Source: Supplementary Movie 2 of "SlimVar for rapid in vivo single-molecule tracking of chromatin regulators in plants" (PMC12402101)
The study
The authors develop SlimVar, a fast widefield fluorescence method with an oblique laser beam, and use it to track and count fluorescently tagged proteins in nuclei of living Arabidopsis thaliana root tips. They apply it to VIN3 and VRN5, two proteins involved in silencing the flowering gene FLC by prolonged cold (vernalisation).

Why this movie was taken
It is an example acquisition from the VRN5-YFP line (VRN5-EYFP in a vrn5-8 mutant), after six weeks of cold and two weeks back in the warm. It shows one large nucleus in a cortical cell, about 25 µm deep. The grey signal is VRN5-YFP fluorescence. Left: raw data. Right: the same data corrected for photobleaching and Gaussian smoothed by 1 pixel. The strong laser deliberately bleaches the YFP during the recording. Single focal plane; the description gives a frame duration of 20 ms and a frame rate of 10 fps (probably playback speed). No clock is printed. Scale bar 2 µm.

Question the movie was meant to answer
How is VRN5-YFP distributed within the nucleus at this stage, and how does its signal change and move from frame to frame?

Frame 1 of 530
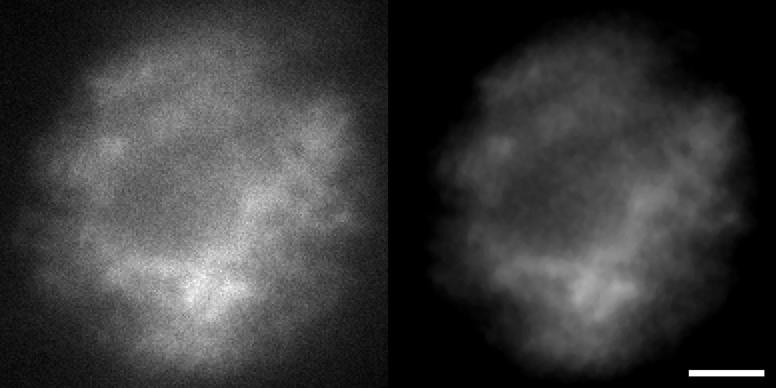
VRN5 is a nuclear accessory protein of Polycomb Repressive Complex 2 (PRC2), which marks chromatin with the silencing modification H3K27me3. Other work shows that cold induces its partner VIN3, while VRN5 is made constitutively; both become enriched at the FLC nucleation region in the cold, and the mark spreads across the gene on return to warmth, keeping FLC off (PMC7615239). Tagged VRN5 forms multi-molecule assemblies in root nuclei, but deleting its VEL self-assembly domain does not shrink them, so contacts with PRC2 may build them instead (PMC7618248). Some assemblies probably diffuse while others sit on chromatin. The experiment bleaches the tags so that dim individual assemblies emerge from the pool and can be tracked and counted.

At this post-cold stage VRN5-YFP is abundant and fills a cortical-cell nucleus about 8 µm across, but unevenly. The protein is depleted from a rounded central region 3–4 µm wide, most likely the nucleolus; the remaining signal there may come partly from above and below the focal plane. VRN5 is richest in the nucleoplasm bordering one side of this region, with weaker patches toward the nuclear periphery. These micrometre-scale patches probably reflect chromatin-rich territories or locally thicker nucleoplasm, and cannot be assigned to FLC, which is unlabelled. Too many tags are still fluorescent for single assemblies to stand out.

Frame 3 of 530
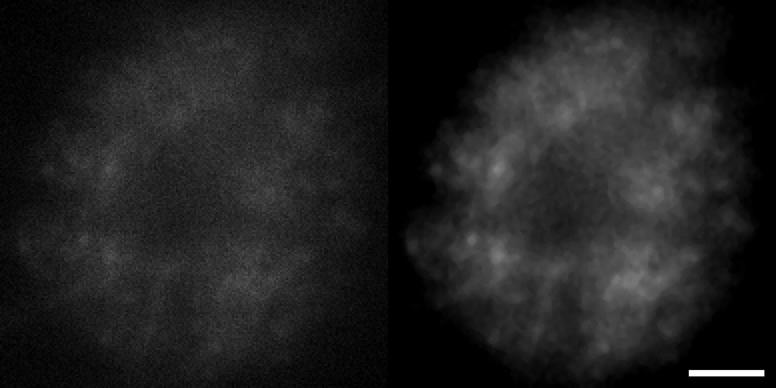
The laser is switching off VRN5's YFP tags faster than the cell could remove or move the protein. The raw nuclear signal falls to a fraction of its starting level within two frames, about 40 ms at the stated frame duration. This is far too quick for degradation or export, so VRN5 itself is presumably still there, mostly dark.

The rich zone beside the nucleolus loses its dominance, even after bleaching correction. Even a freely diffusing complex would probably cover well under a few micrometres in this time, so uneven illumination and bleaching explain this better than VRN5 migration. My earlier reading of that zone as VRN5-rich was therefore too firm. The central depletion persists, supporting VRN5 exclusion from the nucleolus.

With the pool dimmed, the nucleoplasm looks grainier. A few submicrometre bright spots stand out on the opposite side of the nucleolus, faintly in the raw data too. They may be VRN5 assemblies or chance overlaps of several; one frame cannot distinguish these or show chromatin binding.

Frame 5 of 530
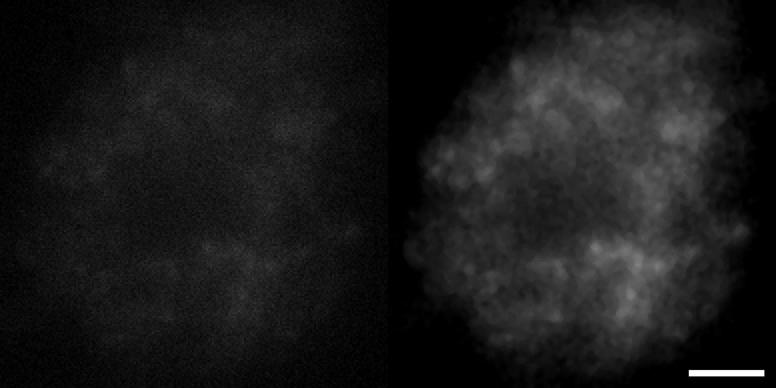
VRN5's fine pattern reshuffles within about 40 ms, while its coarse distribution holds. The submicrometre spots noted beside the nucleolus do not persist: one side retains a broad patch for another frame, which then weakens, and other grains appear elsewhere in the nucleoplasm. An assembly held on chromatin should shift by well under a spot's width in this time, so these spots were probably mobile VRN5, chance overlaps of molecules, or small assemblies whose few lit tags bleached. Movement out of the focal plane is also possible, and photon noise, amplified by the bleaching correction, adds to the turnover.

By contrast, the nucleolar depletion and a micrometre-scale rich patch on the opposite side of the nucleolus from those spots recur in all three frames, though the patch changes shape. That suggests a nucleoplasmic territory through which VRN5 may exchange, though its internal grains cannot be followed individually. Raw signal keeps falling, but more slowly, leaving a dimmer pool still too crowded to resolve bound molecules.

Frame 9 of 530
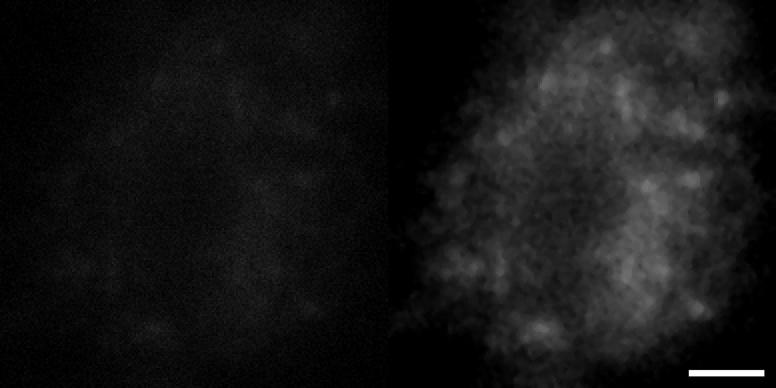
VRN5 now gives the first hint of slower-moving material within the fast-changing pool. At the nucleolar border, beside the richest nucleoplasm, a submicrometre spot absent at frame 5 emerges two frames later and stays within roughly 0.2 µm through frame 9, about 40 ms, while broadening and then dimming. A freely diffusing complex would probably have wandered further, so this may be a VRN5 assembly held briefly on chromatin or slowed by crowding. Successive molecules crossing a dense area could look the same, and three frames cannot prove binding. Another compact patch near the nuclear periphery stands out at frame 9, faintly in the raw data too, over only a weak precursor, so its persistence is untested.

Most other grains still turn over between frames, while VRN5 remains enriched in a broad band along one flank of the nucleolus, supporting a lasting nucleoplasmic territory. Raw signal falls further but gradually, and overlapping molecules still prevent reliable counting.

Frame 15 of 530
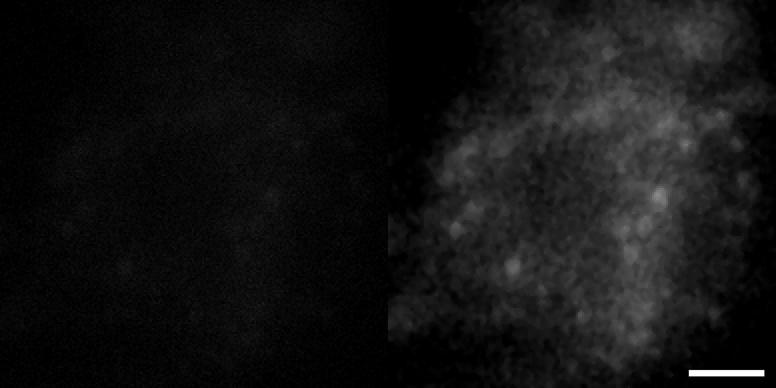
Individual VRN5 assemblies are beginning to stand out, and some hold almost still while the pool around them reshuffles. As bleaching thins the lit pool, compact spots appear in turn at the nucleolar border, at the nuclear periphery and in the nucleoplasm on the other side of the nucleolus. Each lasts two consecutive frames (about 20 ms apart) and shifts by no more than about 0.1 µm, and the last two are faintly visible in the raw data. That favours slowed or chromatin-bound VRN5, although a single small step could also be chance.

Their loss need not mean unbinding, since an assembly with few lit tags can bleach or leave focus. In frame 15 a spot lies about 0.5 µm from the last of these; it may be the same assembly after moving, or another. The patch near the periphery left untested at frame 9 was lost by the next frame, so it was transient.

The nucleolus remains depleted and its richer flank persists, though patchier.

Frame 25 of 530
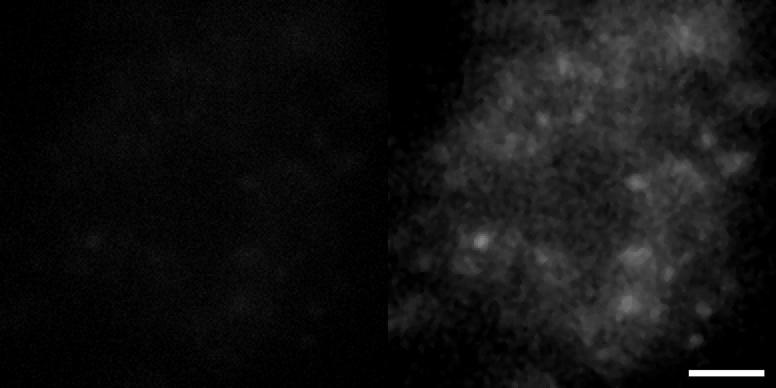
VRN5 continues to divide into quickly redistributing material and a few slower assemblies over these roughly 200 ms. At the nucleolar border, one compact spot keeps its position to about 0.2 µm over two consecutive frames, while a brighter spot beyond the flank disappears from its place in the same 20 ms. The first could be held briefly on chromatin; the second may have diffused away, bleached or left focus. Later, a spot near the periphery stays within about 0.2 µm over three frames (21–23), ending dimmer and broader as two others vanish.

The bright compact spot on the opposite side of the nucleolus, also visible in the raw data, was already there at frame 24 and has moved less than 0.1 µm by frame 25. It lies in a patch that recurred in the preceding frames, so an assembly probably came into focus or settled there and is now slowed or chromatin-bound, at least briefly.

I described the whole rich flank as persistent too broadly: only one stretch recurs reliably, while the rest brightens and fades, as expected if mobile VRN5 passes through it and few lit tags remain. The nucleolus stays depleted.

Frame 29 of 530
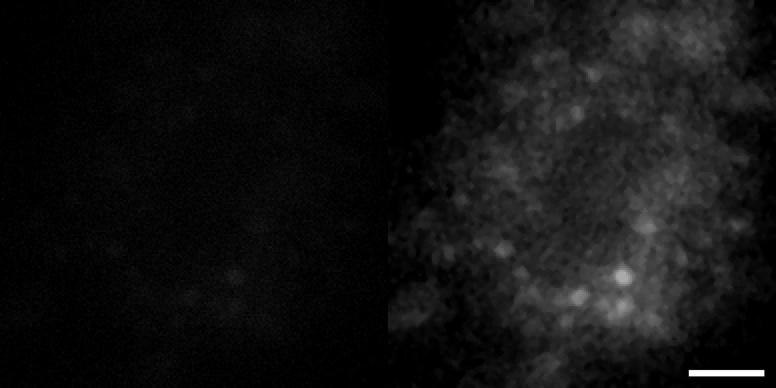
VRN5 now gives its clearest sign of a slowed, possibly chromatin-bound assembly. In the recurrent rich stretch beside the nucleolus, a spot stays within about 0.1 µm over three consecutive frames (about 40 ms), and a weak precursor sits there one frame earlier. It grows brighter and more compact, and shows in the raw data. As bleaching cannot brighten a spot, the assembly probably settled into focus, wandering less during each exposure, or gained another molecule. A separate spot 0.5 µm away held for two frames before this one strengthened, so a short hop between sites is also possible.

The spot across the nucleolus that I left untested stays within 0.1 µm for one further frame but broadens, then fades, consistent with brief residence followed by bleaching, release or defocus. Elsewhere, a pair of bright spots appears and is lost within one frame, leaving only a diffuse patch where one had been, so mobile VRN5 still surrounds the slower assemblies. The nucleolus remains depleted.

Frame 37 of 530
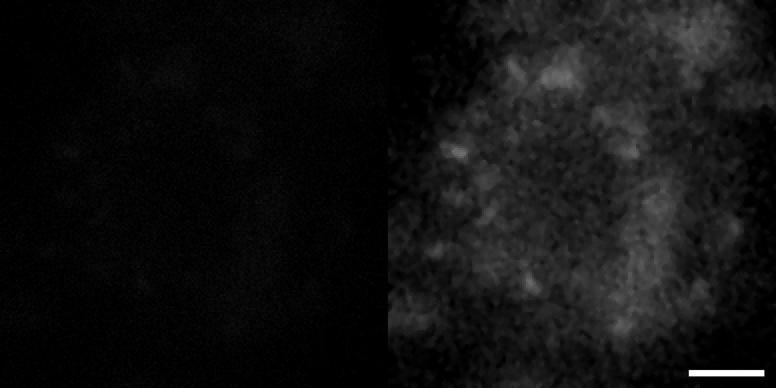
The slowed VRN5 assembly beside the nucleolus does not stay compact for long. One frame after its brightest point it is broader and dimmer at about 0.1 µm, and a frame later its place holds only diffuse signal. Release, bleaching or defocus would all fit, so any binding was either brief or seen only briefly.

Mobile VRN5 then dominates, with bright spots appearing near the periphery, at the nucleolar border and at the edge of the rich flank. Most leave their places within 20 ms, but some places are revisited: a spot at the flank's edge by the nucleolus at frame 31 is absent for two frames and bright again at 34 within 0.05 µm, and the spot across the nucleolus from frame 25 is back at 30–31. A blinking assembly held in place, or a second visitor, would look the same. Elongated patches about 1 µm long are probably assemblies moving during the exposure or neighbours overlapping.

The rich flank recurs as a long, smooth band. Its raw signal has been fading more slowly than the rest of the nucleoplasm since about frame 10, so unmoving, slower-bleaching background, perhaps autofluorescence, probably adds to VRN5 there.

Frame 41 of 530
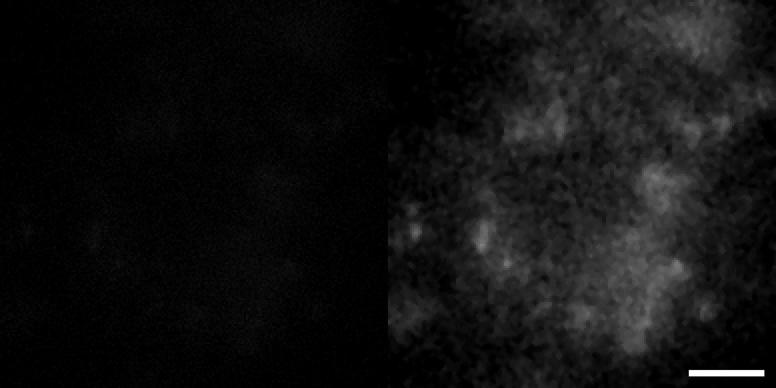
VRN5 again shows both behaviours together: most spots are lost within 20 ms, while a few assemblies stay local. Across the nucleolus from the rich flank, the peripheral spot from frame 37 stays within about 0.3 µm over three frames, dims, and is gone by frame 40. This could be confined VRN5 whose lit tags bleached, or an assembly that left focus.

Within the flank, two neighbouring spots give way to another pair. One site holds to about 0.1 µm over frames 39–40 and another over frames 40–41. Two briefly held assemblies would explain this, but so would a roughly 0.5 µm shift of the pair, so identities remain uncertain. Opposite, a diffuse patch recurs within about 0.3 µm over the last three frames and becomes brighter and more compact by frame 41, perhaps through slowing, better focus or a new arrival.

Elsewhere, bright spots at the nucleolar border and near the periphery last one frame, as expected of mobile VRN5. The nucleolus stays depleted.

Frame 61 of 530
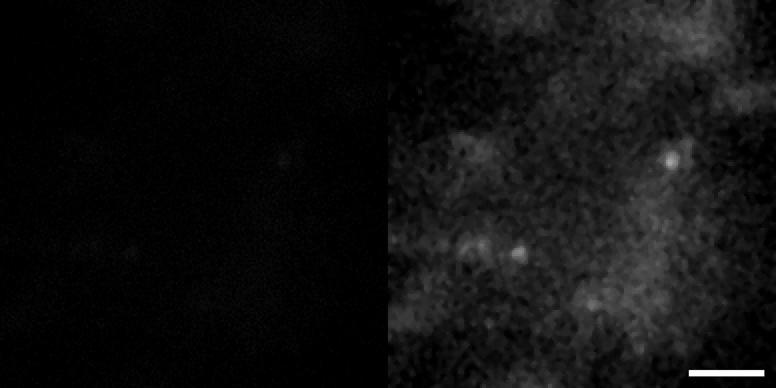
VRN5 assemblies now stand out more clearly as bleaching thins the lit pool, and some hold a site for longer than before. Beyond the outer side of the rich flank, toward the periphery, a spot stays within about 0.2 µm over four consecutive frames (47–50), with sightings at the same place at 45 and 52: about 140 ms in all. Slowed or chromatin-bound VRN5 explains this better than free diffusion. A peripheral spot likewise holds within 0.1 µm through frames 41–44, disappears, and is back at its place at 50 and 53, so it may blink or be replaced.

Across the nucleolus, a bright patch is present at 56–58 and a smaller, dimmer spot at 61 lies within about 0.2 µm. Signal wanders by up to about 0.4 µm at 59 and no compact spot marks the place at 60, so this looks more like confined movement or replacement than one fixed assembly.

Within the flank, bright spots rise and are mostly lost within 20–40 ms. Its smooth band neither moves nor follows them and keeps fading more slowly than the nucleoplasm around it, so it is a poor measure of VRN5. The spot newly beside the flank's end has untested residence. The nucleolus stays depleted and yields no spots.

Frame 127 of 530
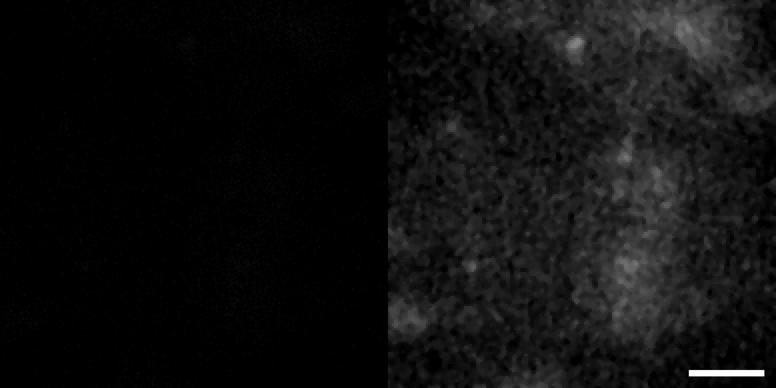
VRN5 shows brief but real residence at several sites during these roughly 1.3 s, although most assemblies turn over within a frame or two. In the rich flank, a bright spot holds within 0.1 µm over six consecutive frames (93–98), about 100 ms, is absent from 99 to 102, then reappears within about 0.2 µm at 103 and at the original place at 105 before being lost. A chromatin-held assembly that blinks, or a second VRN5 arriving at the same site, would explain the gap; continuous visible residence is only about 100 ms.

Other spots hold similarly: one below the nucleolus over frames 76–82, and one on the flank's outer side over 120–124. The compact spot at the flank's end from frame 61 flickers within about 0.2 µm until 71, so its site was occupied repeatedly for about 200 ms. Across the nucleolus, signal near the frame 61 site recurs at 62–64 and 71–74 before clearing. The peripheral spot at 127 has a weaker counterpart there at 125–126.

Smooth patches at the field edges lie outside the nucleus and never produce spots, so I may have counted autofluorescence as peripheral VRN5 earlier. The flank's smooth band again fades more slowly than the nucleoplasm, so it need not be VRN5.

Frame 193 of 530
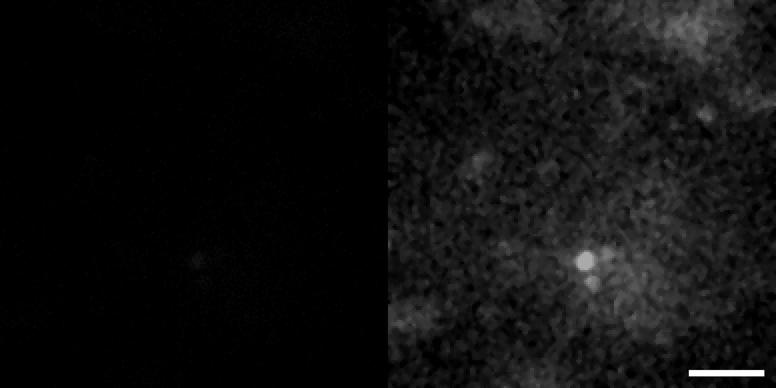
VRN5 gives its longest residence so far within the rich flank. A spot there holds within about 0.1 µm from frame 140 to 151, seen in ten of twelve frames and clear in the raw data, then is lost by 152. Some 200 ms at one place far exceeds what a freely diffusing complex would show, so this assembly was probably bound to chromatin or otherwise confined; its two missing frames suggest blinking or dimming. The bright pair at 149 is this resident plus a neighbour. Toward the periphery on the opposite side, another spot holds for five frames (166–170).

By contrast, the intense spot at the nucleolar border by the lower flank is mobile. It occupies its place only at frame 193: a bright spot lies about 0.7 µm away one frame before. Spots near this place at 156, 160 and 165–166 are separated by empty frames, so they are separate visits to one region, not one assembly held for 660 ms. Its contrast could reflect several lit tags, but bleaching correction also amplifies late spots, and other work shows eYFP blinking and switching back on (PMC4571581).

The patches at the field edges remain unchanged and spot-free, further supporting autofluorescence.

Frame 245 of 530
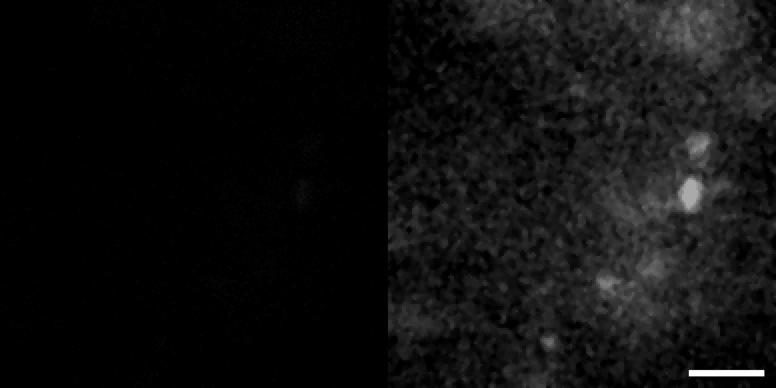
VRN5 assemblies still arrive and leave through this roughly 1 s, but one holds its site clearly. At the nucleolar border on the side away from the rich flank, a compact spot stays within about 0.1 µm over seven consecutive frames (236–242), some 120–140 ms, and shows in the raw data. Slowed or chromatin-bound VRN5 is the best explanation, and it ends by bleaching, release or defocus.

Other assemblies behave as mobile ones. The intense spot from frame 193 is gone from its place by the next frame, bright spots at 209 and 210 are each lost within 20 ms, and by 219 no bright assembly stands out. On the flank's outer side, spots lie within 0.2 µm at frames 228 and 236, but none appears between, so these are better read as two visits than as one held assembly. Farther along, spots shift by 0.4–0.8 µm between samples. The brightest, at frame 245, is elongated, was already there at 244, and is faintly visible in the raw data; it is probably VRN5 moving during the exposure or two neighbours overlapping.

The flank's smooth band stays unmoved whether or not spots cross it, so slow-bleaching background probably contributes. I leaned too hard on brightness at frame 193, since bleaching correction amplifies late spots.

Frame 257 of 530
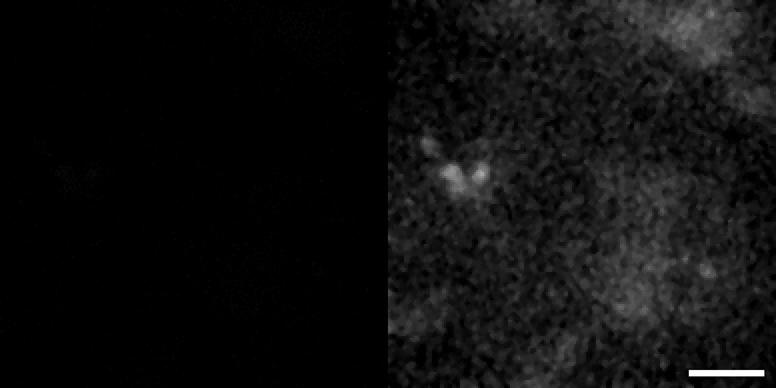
VRN5 assemblies again divide between mobile and briefly held ones over these 240 ms, on both sides of the nucleolus. The elongated assembly on the flank's outer side shifts by only about 0.2 µm over 40 ms, but dims. Bright spots then lie 0.7–1.2 µm apart between samples before fading. One VRN5 assembly released from chromatin and diffusing would fit, as would successive arrivals.

Across the nucleolus, spots hold in turn: one over frames 246–248, another over 252–254, and a peripheral one over the last three frames, 255–257, each within about 0.15 µm. A weak spot toward the nuclear periphery away from these holds to about 0.15 µm over 247–251, about 80 ms. All are candidates for slowed or briefly chromatin-bound VRN5. A second spot about 1 µm from the peripheral one is seen at about the same place at 255 and 257, brighter the second time, and a third joins them at 257. Several assemblies are thus nearby at once, but whether one chromatin region gathers them or they meet by chance cannot be told from 40 ms.

The flank's smooth band is still present without bright spots, so it does not depend on visible assemblies.

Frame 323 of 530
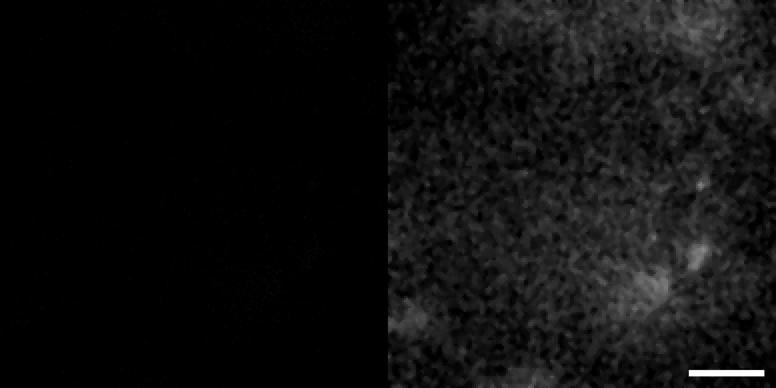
VRN5 assemblies turn over quickly in these roughly 1.3 s, and none is seen to hold one site beyond about 100 ms. The members of the trio across the nucleolus part ways: the third is lost after a single frame and the second by frame 259, while the most peripheral stays within about 0.1 µm through 259, five frames from its start at 255. That one could be chromatin-bound; I leaned too far in suggesting a region holding several assemblies together.

Elsewhere, holds are brief. Near the nuclear edge below the nucleolus a spot keeps its place over frames 299–301, and toward the outer side of the flank another over 302–305, about 60 ms each. Most bright spots are shorter: one on the flank's outer side at 268 is faint a frame later, another at 312 lasts one frame, and the elongated one at 323 is new in that frame. Unrelated VRN5 assemblies entering focus and moving on explain these best; the broad patch beside the last may be one moving during exposure, out of focus, or several overlapping.

At frame 290 the flank is a smooth band without bright spots. With its unchanged place and slower bleaching, that band probably includes background and should not be read simply as a mobile VRN5 pool.

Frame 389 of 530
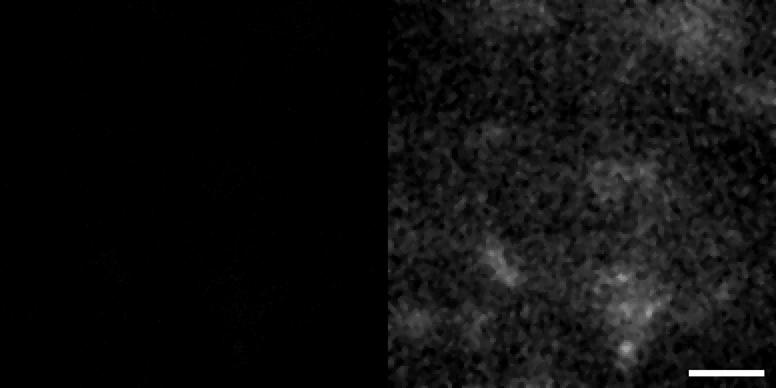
VRN5 shows its best candidate so far for repeated capture at one chromatin site. At the edge of the nucleus by the lower end of the rich flank, a compact spot sits within about 0.15 µm of one place at frames 350–356, 365–369, 378–380 and 387–389, with empty gaps of about 140–180 ms between. It is detected at every frame of the first bout but weak at 353, bright at 368–369, and visible in the raw data. Over the preceding 320 frames this place is almost never occupied, so the four bouts within 0.8 s are unlikely to be chance. One chromatin-held assembly whose few tags blink would explain them, as would several VRN5 molecules binding the same site in turn; the site need not be FLC, which is unlabelled.

Most assemblies still move on sooner. Farther along the flank, spots recur from frame 345 but shift by 0.5–1.1 µm between samples, more like mobile VRN5. The bright spot at 334 lasts one frame, and the broad patch near the nucleolar border at 378 is lost by the next sample; it is probably out-of-focus or overlapping VRN5. A weaker spot near the periphery holds over 380–384. The flank's smooth band persists, but may include background.

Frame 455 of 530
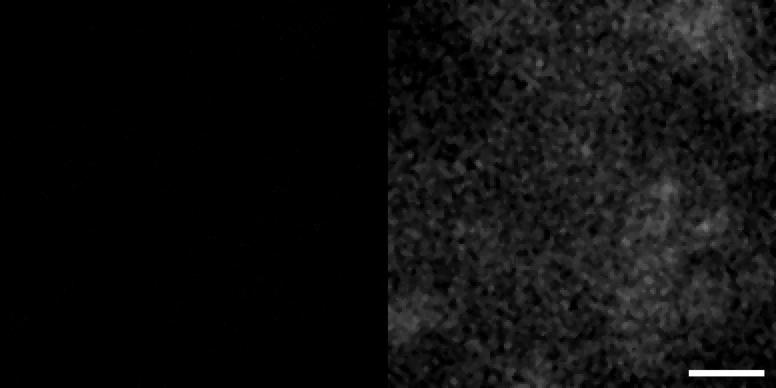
VRN5 gives the clearest residence in the recording. On the flank's outer side, one compact spot stays within about 0.1 µm over eleven consecutive frames (428–438), some 200–220 ms, with a last weak sighting at 439, and it is plain in the raw data. Neighbouring spots come and go around it in single frames, so the nucleus and focus are steady and this assembly is truly slowed. Chromatin binding is the natural reading; its loss may be bleaching, release or defocus.

A second assembly near the nuclear periphery behaves alike: a spot holds within 0.1 µm over frames 418–423, is lost, and is back at the same place at 429–430, as expected if it blinks or the site is filled again. The site at the flank's lower end that was active until frame 391 shows signal again at 401–402 and then stays empty.

Most other spots turn over within 20–40 ms. Spots at 433 and 444 within the flank lie about 0.3 µm apart with none between, so they were probably different visitors. Diffuse signal over the nucleolus is now hard to tell from noise, but VRN5 remains excluded: none of about 90 spots in this interval lies in the nucleolar region, where about nine would be expected by area.

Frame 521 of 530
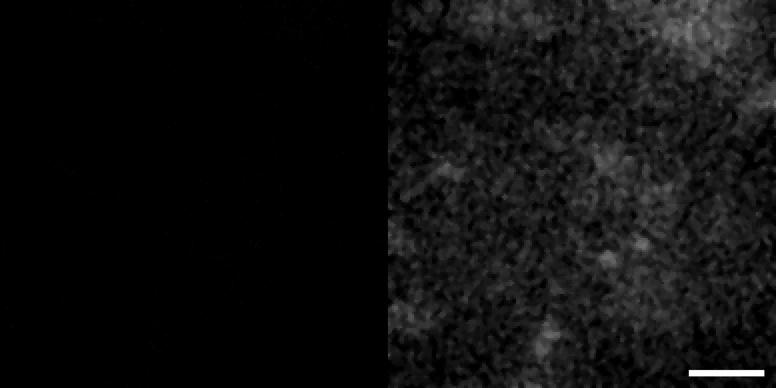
VRN5 assemblies remain detectable near the end of the recording, and several hold their sites even though bleaching has left mostly a dim diffuse signal. Over these roughly 1.3 s, a spot near the nuclear periphery stays within 0.1 µm for six frames (472–477), and an intense one below the nucleolar region for five (487–491), when a weaker peripheral one holds too (487–490). All would fit slowed or chromatin-bound VRN5. Within the flank a spot keeps its place over frames 458–461, then lies about 0.25 µm away over 462–466, suggesting confined movement or a short hop. On the opposite rim of the nucleolus, another wanders over about 0.2–0.4 µm between 488 and 494, as a loosely tethered assembly might.

Others are mobile: the bright spot in the flank at 499 lasts one frame and that at 477 lasts two. Along the outer side, spots recur near one place at 455–457, 487–490 and 505–510 with long empty gaps, so repeated visits or blinking explain them better than continuous binding. Such late appearances suggest VRN5 with lit tags entering focus, or YFP recovering from dark states.

Spots still avoid the nucleolus. At 521 a new pair sits between the nucleolar region and lower flank, with an elongated patch below; their residence is untested.

